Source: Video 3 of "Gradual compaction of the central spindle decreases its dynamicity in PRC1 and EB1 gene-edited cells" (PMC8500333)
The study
The authors use CRISPR/Cas9 to tag the microtubule-associated proteins EB1 and PRC1 at their own genes in human hTERT-RPE1 cells, and film live cells to study the spindle during mitosis at near-natural protein levels.

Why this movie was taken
It is part of the basic description of the doubly tagged cell line, with no drug or depletion treatment beyond thymidine synchronisation and release. mGFP-EB1 (green) is a marker for growing microtubule ends; mCherry-PRC1 (magenta) is a crosslinker of antiparallel microtubules; Hoechst 33342 (blue) stains DNA. Five rows, labelled in the frames, show metaphase, early anaphase, mid anaphase, late anaphase and telophase; they appear to be separate cells played side by side, not one cell followed through division. Columns, left to right: DNA, PRC1, EB1, merge. Spinning disk confocal, single plane, 4 frames per second; the printed clock (min:s) runs from 00:00 to 00:24. Scale bar 10 µm.

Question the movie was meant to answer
Where are EB1 and PRC1 found in cells at each labelled stage, and how does the EB1 signal move over these seconds?

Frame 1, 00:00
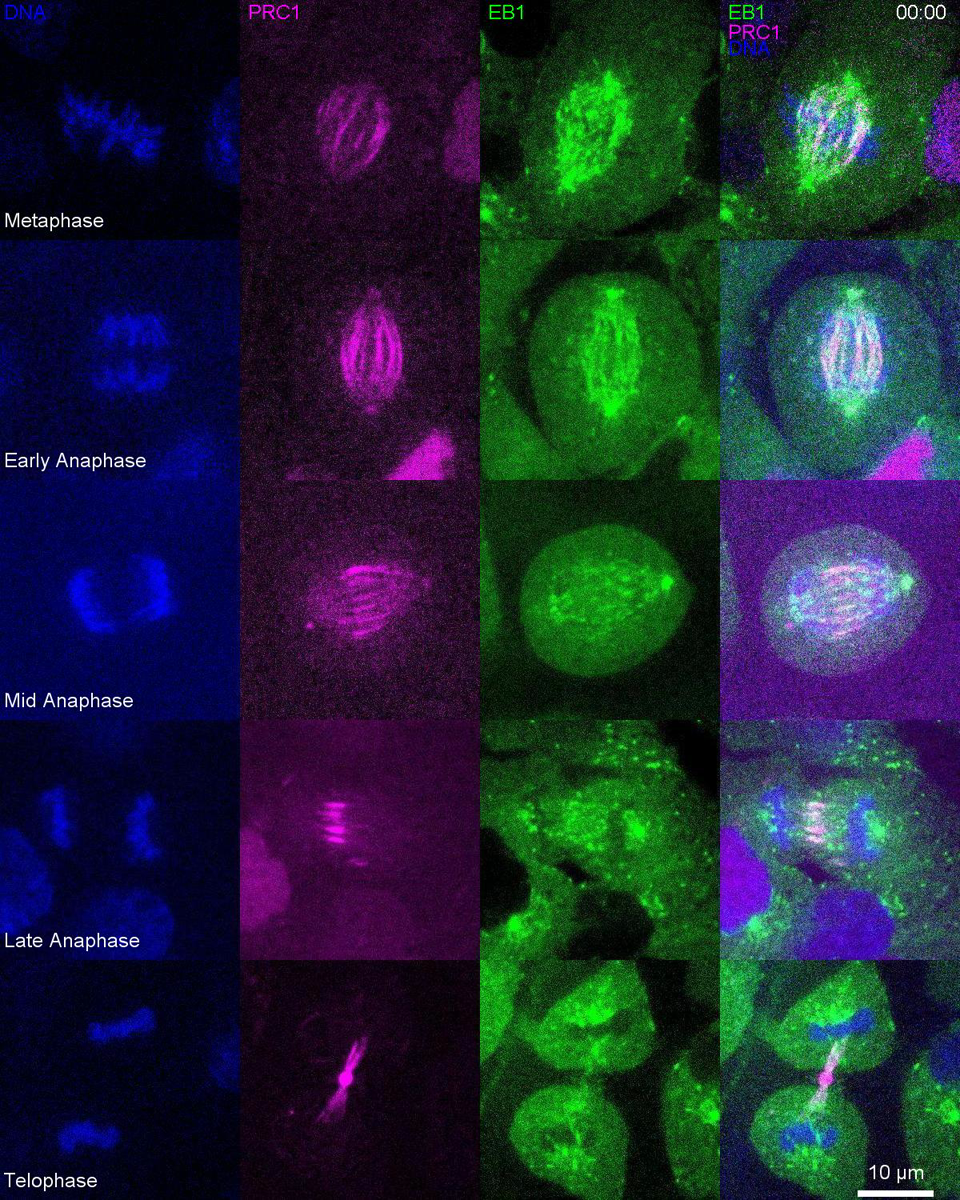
The spindle is a microtubule machine that separates chromosomes and then helps set up cytokinesis. EB1 binds the freshly polymerised stretch behind a growing plus end, turning over within seconds, so a moving EB1 comet reports growth rather than transport of the protein. PRC1 dimers crosslink antiparallel microtubules; in other work, falling Cdk1 activity at anaphase lets PRC1 recruit KIF4A and focus on the plus-end overlaps. With both proteins tagged at their own genes, the movie asks where each sits at each stage and how EB1-marked ends move over 24 seconds.

These are different cells, so the rows give a staged comparison. In metaphase, PRC1 already lines long fibres across the chromosome plate, probably bridging bundles, which carry PRC1 in HeLa cells too (PMC4728446), while EB1 fills the spindle and its poles. In early and mid anaphase, PRC1 still coats long bundles between the parting chromatids, with fainter foci near the early-anaphase poles. By late anaphase most of it is in short midzone bars, with a couple of separate short streaks; EB1 puncta surround the bars, cap the chromatin on its poleward side and dot the cytoplasm. The rows of puncta near the free edge lie across a cleft, probably in a neighbouring interphase cell. In telophase PRC1 peaks at the presumptive midbody and tapers along the flanking bundles; EB1 is near background at the midbody itself, but marks those bundles almost as strongly as the region poleward of the chromatin. Interphase neighbours hold PRC1 in their nuclei. Direction of growth cannot be read from one frame.

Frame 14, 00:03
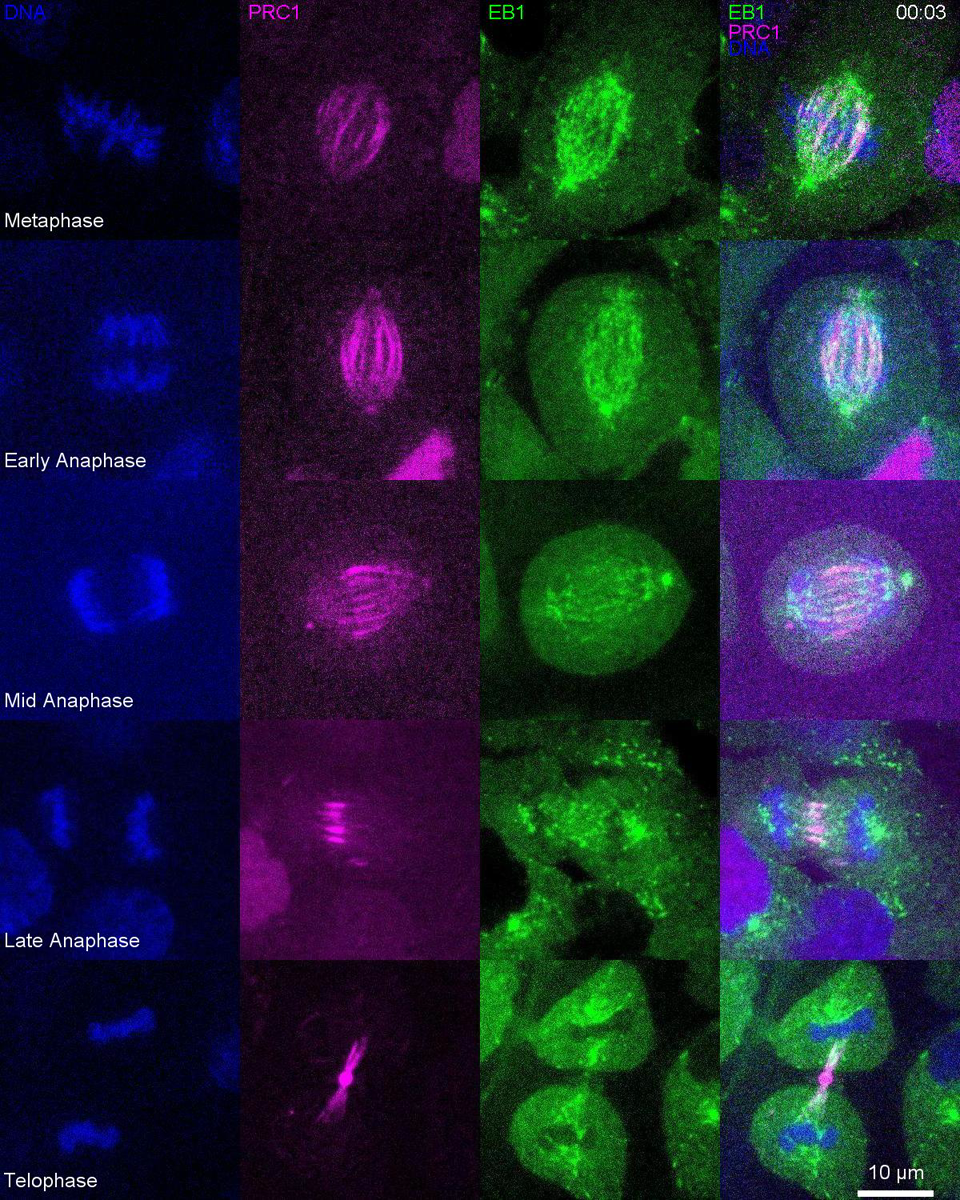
Growing microtubule ends advance outward from the spindle poles within seconds, through spindles whose overall layout holds. Comets followed from frame to frame mostly move away from the nearer pole: into the spindle, and outward in the telophase cells. Typical speeds are about 0.2-0.3 µm per second, in line with EB1 comets in other dividing epithelial cells, which reach 0.32 µm per second (PMC13322201). A comet therefore covers just under a micrometre here, enough to redraw the fine pattern but not the spindle.

The early-anaphase spindle is not still: its axis swings by several degrees, the poles moving sideways in opposite directions while the cell outline stays put. One pole's EB1 focus blurs and fades as the other stays compact and bright. The spindle is therefore probably tipping in depth as well as in plane, because bleaching or a whole-cell focus drift should affect both poles. Bleaching is present too, lowering cytoplasmic EB1 in all five cells. In mid anaphase EB1 still lies in rows between the chromatids, probably ends growing along PRC1-coated bundles.

DNA and PRC1 look unchanged down to the grain, so they may be held stills, and their constancy does not show that PRC1 is stably bound.

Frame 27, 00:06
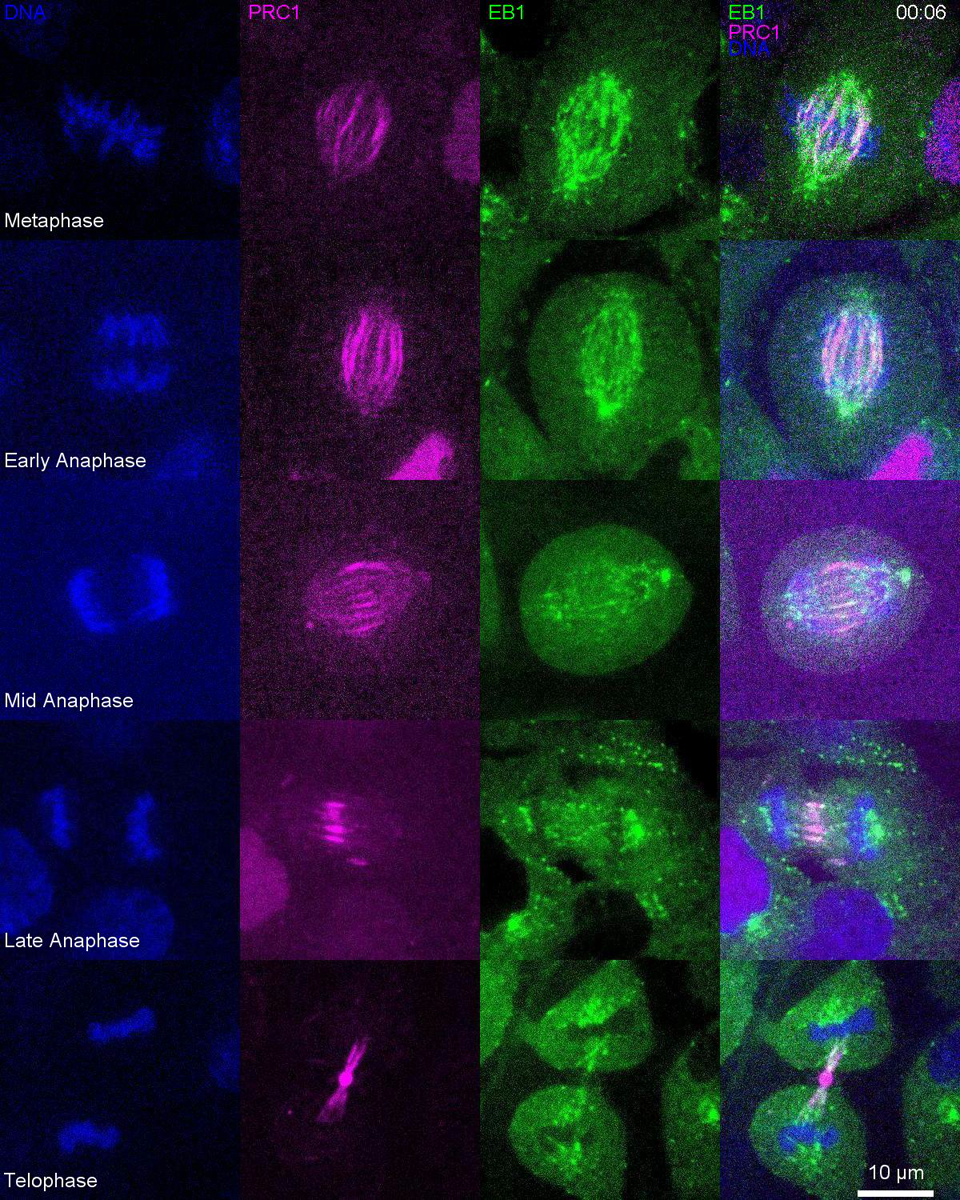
Plus ends keep turning over, while PRC1 holds its stage-specific address on the bundles. PRC1 now shows a new snapshot, arriving in one step at about 6 s, so my held-still reading needs amending: it was probably imaged every several seconds and held between, whereas DNA still looks frozen. PRC1 lines long bundles through early and mid anaphase, and late anaphase keeps its short midzone bars, so no stage changes its basic pattern. In early anaphase the new snapshot catches the bundles rotated by about 7 degrees, confirming that the spindle itself has swung. The PRC1 focus at the pole with the faded EB1 has weakened most; at the other pole it is dimmer but EB1 stays bright. One pole tipping out of the plane is likelier than sudden release.

EB1 puncta redraw throughout. Near the late-anaphase cell, the puncta across the cleft fall into clearer rows and creep toward the free cell edge at about 0.15 µm per second, with earlier comets in line with later ones, probably ends growing along neighbouring or shared tracks. Inside the dividing cell, ends in the midzone grow from both sides toward the PRC1 bars, placing plus ends at the overlap. The mid-anaphase pole focus stays bright while moving slightly toward the cell edge.

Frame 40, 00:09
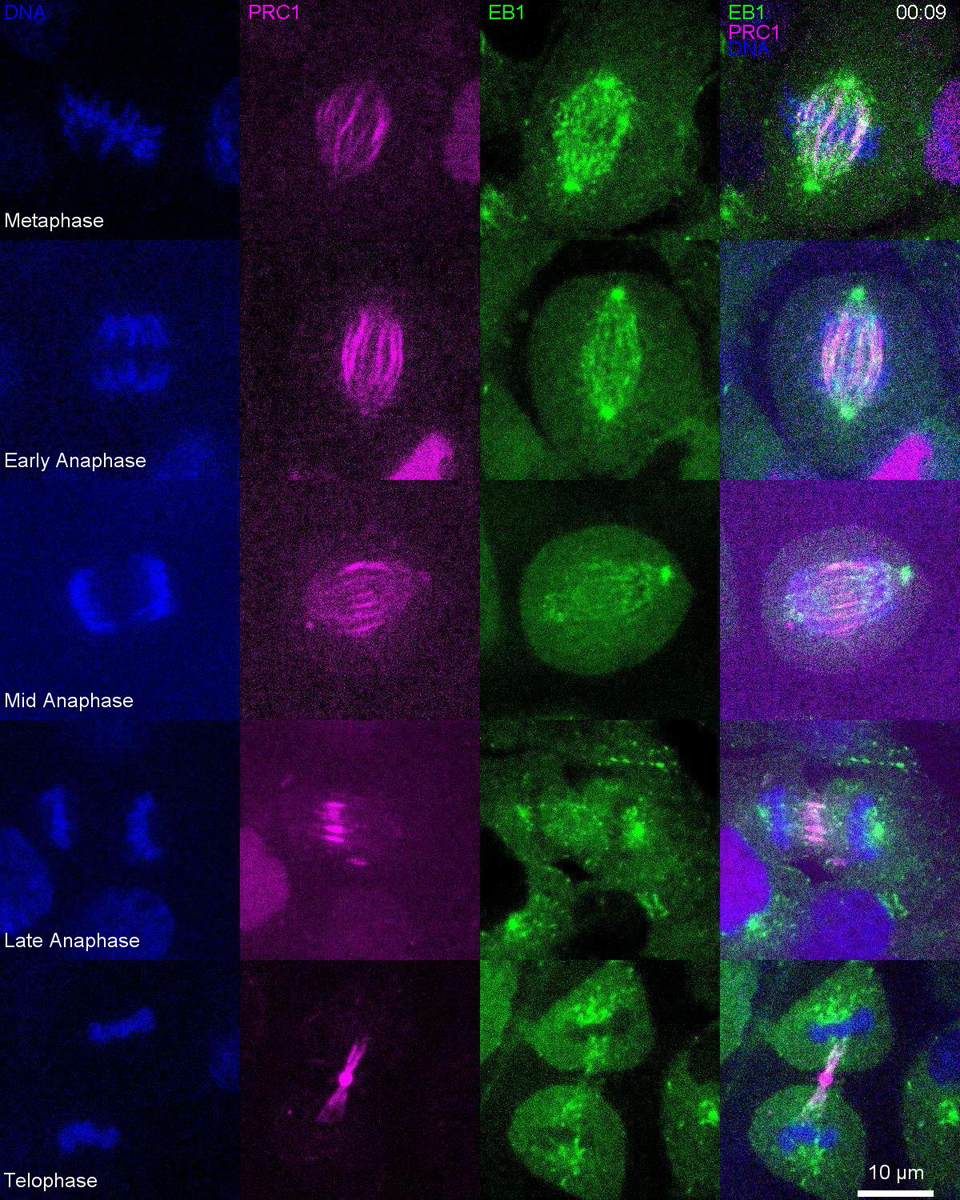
Microtubules keep growing from and around the spindle poles, and the early-anaphase pole that had faded comes back into view. EB1 there condenses into a compact focus over about two seconds, while the opposite pole has stayed bright throughout, and the spindle axis begins to swing back toward its starting angle. Since bleaching cannot reverse, it does not explain the earlier loss at that pole; the pole tipping back into the plane is likeliest, although a local burst of nucleation remains possible. One metaphase pole also sharpens. The foci probably combine many short, newly growing microtubules with EB1 held at the centrosome, where AKAP350 recruits it during mitosis in MDCK cells (PMC5668257).

Metaphase EB1 now reads more as separate puncta than continuous fibres, and most of those that can be followed travel away from the nearer pole. Near the late-anaphase cell, across the cleft, one row of EB1 puncta persists along the same line while its neighbours thin out. Its comets keep station behind one another as they move slowly toward the free edge, so several ends are probably growing along a shared or bundled track. PRC1 and DNA show no new image, so nothing can be said about PRC1 turnover here.

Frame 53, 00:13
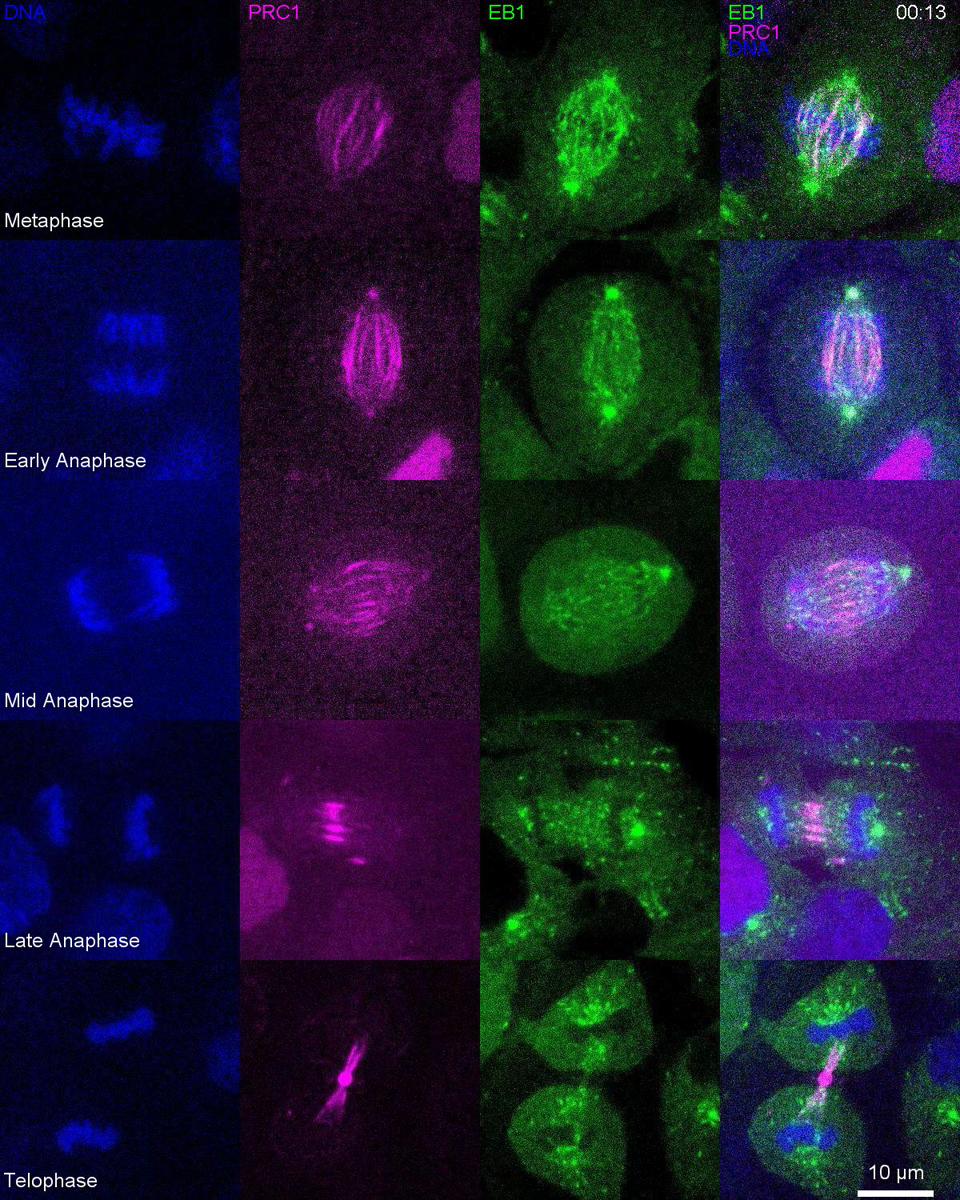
The early-anaphase spindle shows PRC1 clearly at both poles again, so the earlier weakening was probably the spindle tipping rather than release. The foci return in one step with the new PRC1 snapshot near 12 s and coincide with the EB1 foci already back by 9 s, so the apparent lag is just sparser sampling. The bundles have also swung back to within a degree or two of their starting angle. Most PRC1 still lines the interpolar bundles, and the late-anaphase bars and telophase midbody hold their positions.

DNA also refreshes now, so it was sampled rather than frozen throughout. Across those 12.5 seconds the early-anaphase chromatid masses moved apart by roughly 0.8-1 µm, from about 6.4 to 7.3 µm, with less change in mid anaphase and hardly any in late anaphase. That fits ongoing anaphase movement, although two snapshots of a tipping spindle give only an approximate rate.

Plus-end growth continues in every cell. Metaphase EB1 again forms rows along the spindle. In late anaphase, puncta scatter through the midzone, and the edge row across the cleft persists. In telophase they fan out poleward of the chromatin, and the comets that can be followed run outward from the pole region, so plus ends are growing toward the cortex.

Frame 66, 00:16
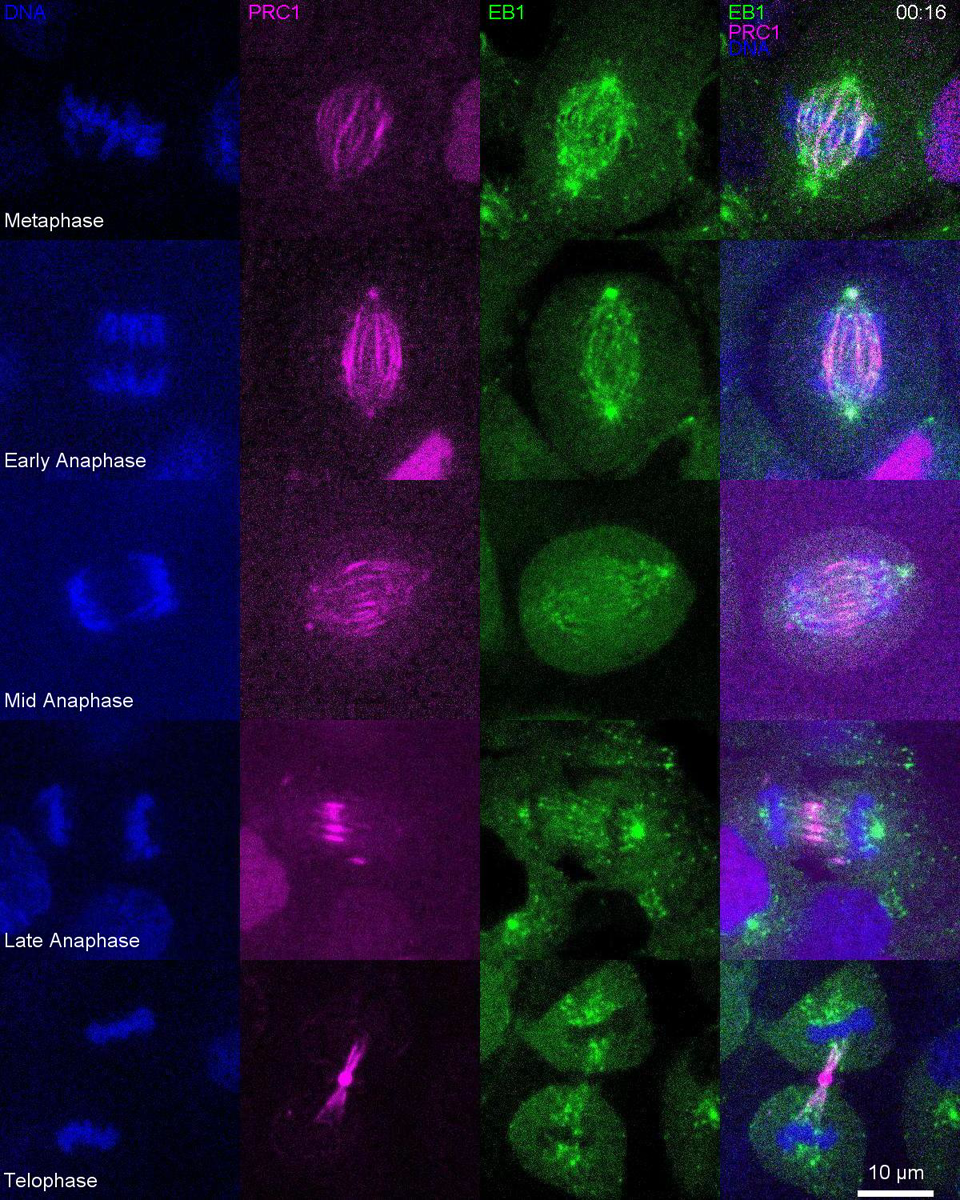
Beside the late-anaphase cell, microtubules grow outward toward the free edge of what is probably an interphase neighbour. The row of EB1 puncta thins along its inner length while bright puncta gather at its outer end, because the leading comets keep advancing at roughly 0.1-0.15 µm per second. New comets still appear farther in, so the supply has not stopped. A second EB1 cluster, beside a neighbouring interphase nucleus, changes shape but does not travel. It is more likely EB1 on a perinuclear structure, perhaps Golgi or centrosome, than a group of advancing ends.

In telophase, the poleward EB1 fan breaks into fewer puncta, most still moving outward, and EB1 persists on the bundles flanking the midbody. Growth therefore continues on both sides of the bridge, while its PRC1-rich centre stays EB1-poor. The mid-anaphase pole focus softens, a fluctuation that focus can explain, while the metaphase poles hold and EB1 still traces the spindle fibres. The early-anaphase spindle completes its swing back to its starting angle with both pole foci compact. PRC1 and DNA show no new snapshot, so their turnover remains untested.

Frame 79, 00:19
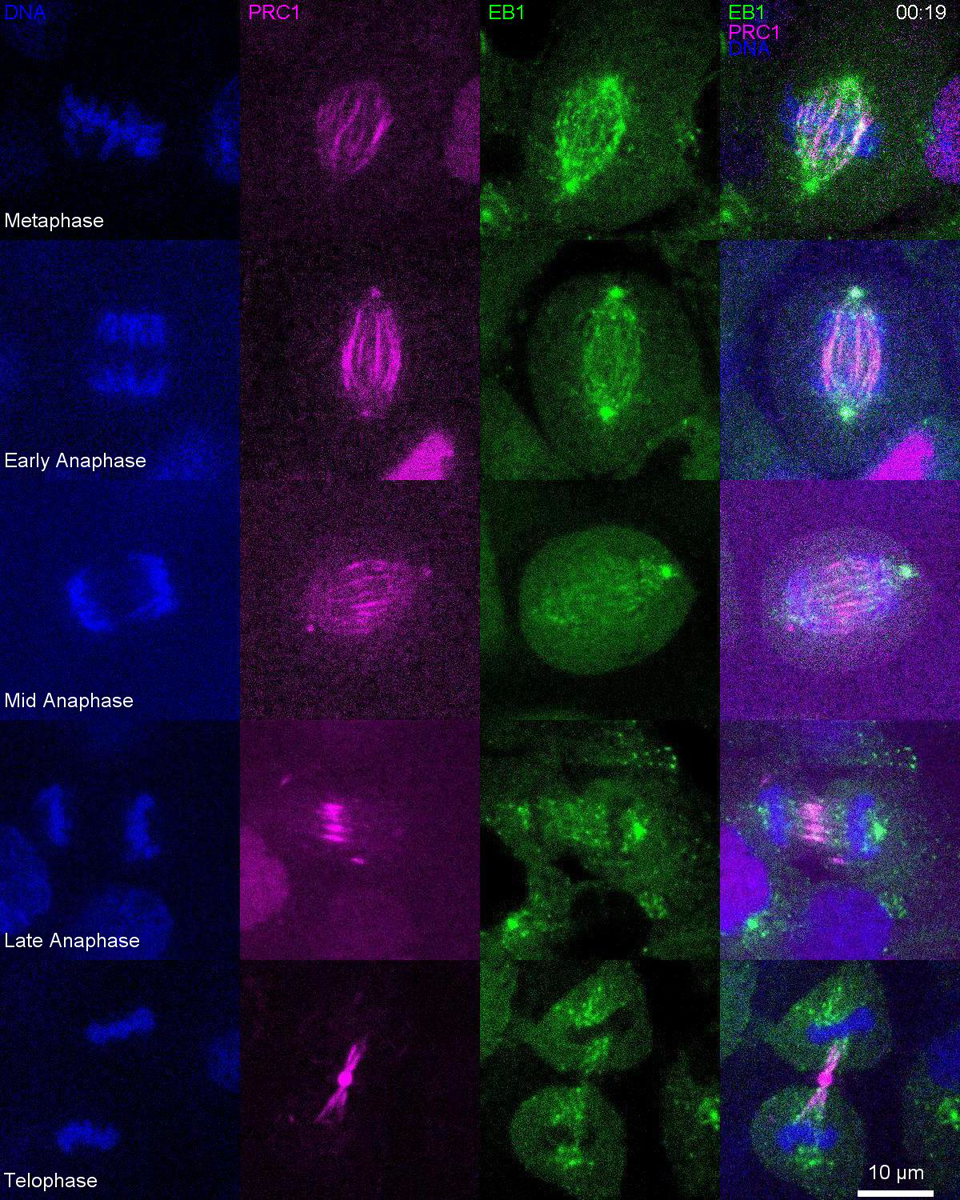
Microtubules continue to polymerise in every cell, while PRC1 keeps its stage-specific pattern over another sampling interval. PRC1 updates near 18-19 s, about six seconds after its last snapshot. It still lines early- and mid-anaphase bundles, sits in the same late-anaphase bars and peaks at the telophase midbody. Persistence of the pattern does not mean the same molecules stayed bound; photobleaching recovery would be needed to test that.

Across the cleft from the late-anaphase cell, EB1 now marks spaced puncta along two roughly parallel lines. Fresh comets enter these tracks behind the leaders, and nearly all move toward the free edge, so successive ends are using the same routes. The perinuclear cluster persists in place.

The mid-anaphase pole regains a compact EB1 focus, with PRC1 in the same place, probably a focus fluctuation. The late-anaphase pole focus holds up against the cytoplasm, which is dimming by bleaching. The early-anaphase poles stay bright, and their axis is swinging again in the same direction as in the first seconds, by about four degrees. The spindle is therefore rocking rather than making a single turn.

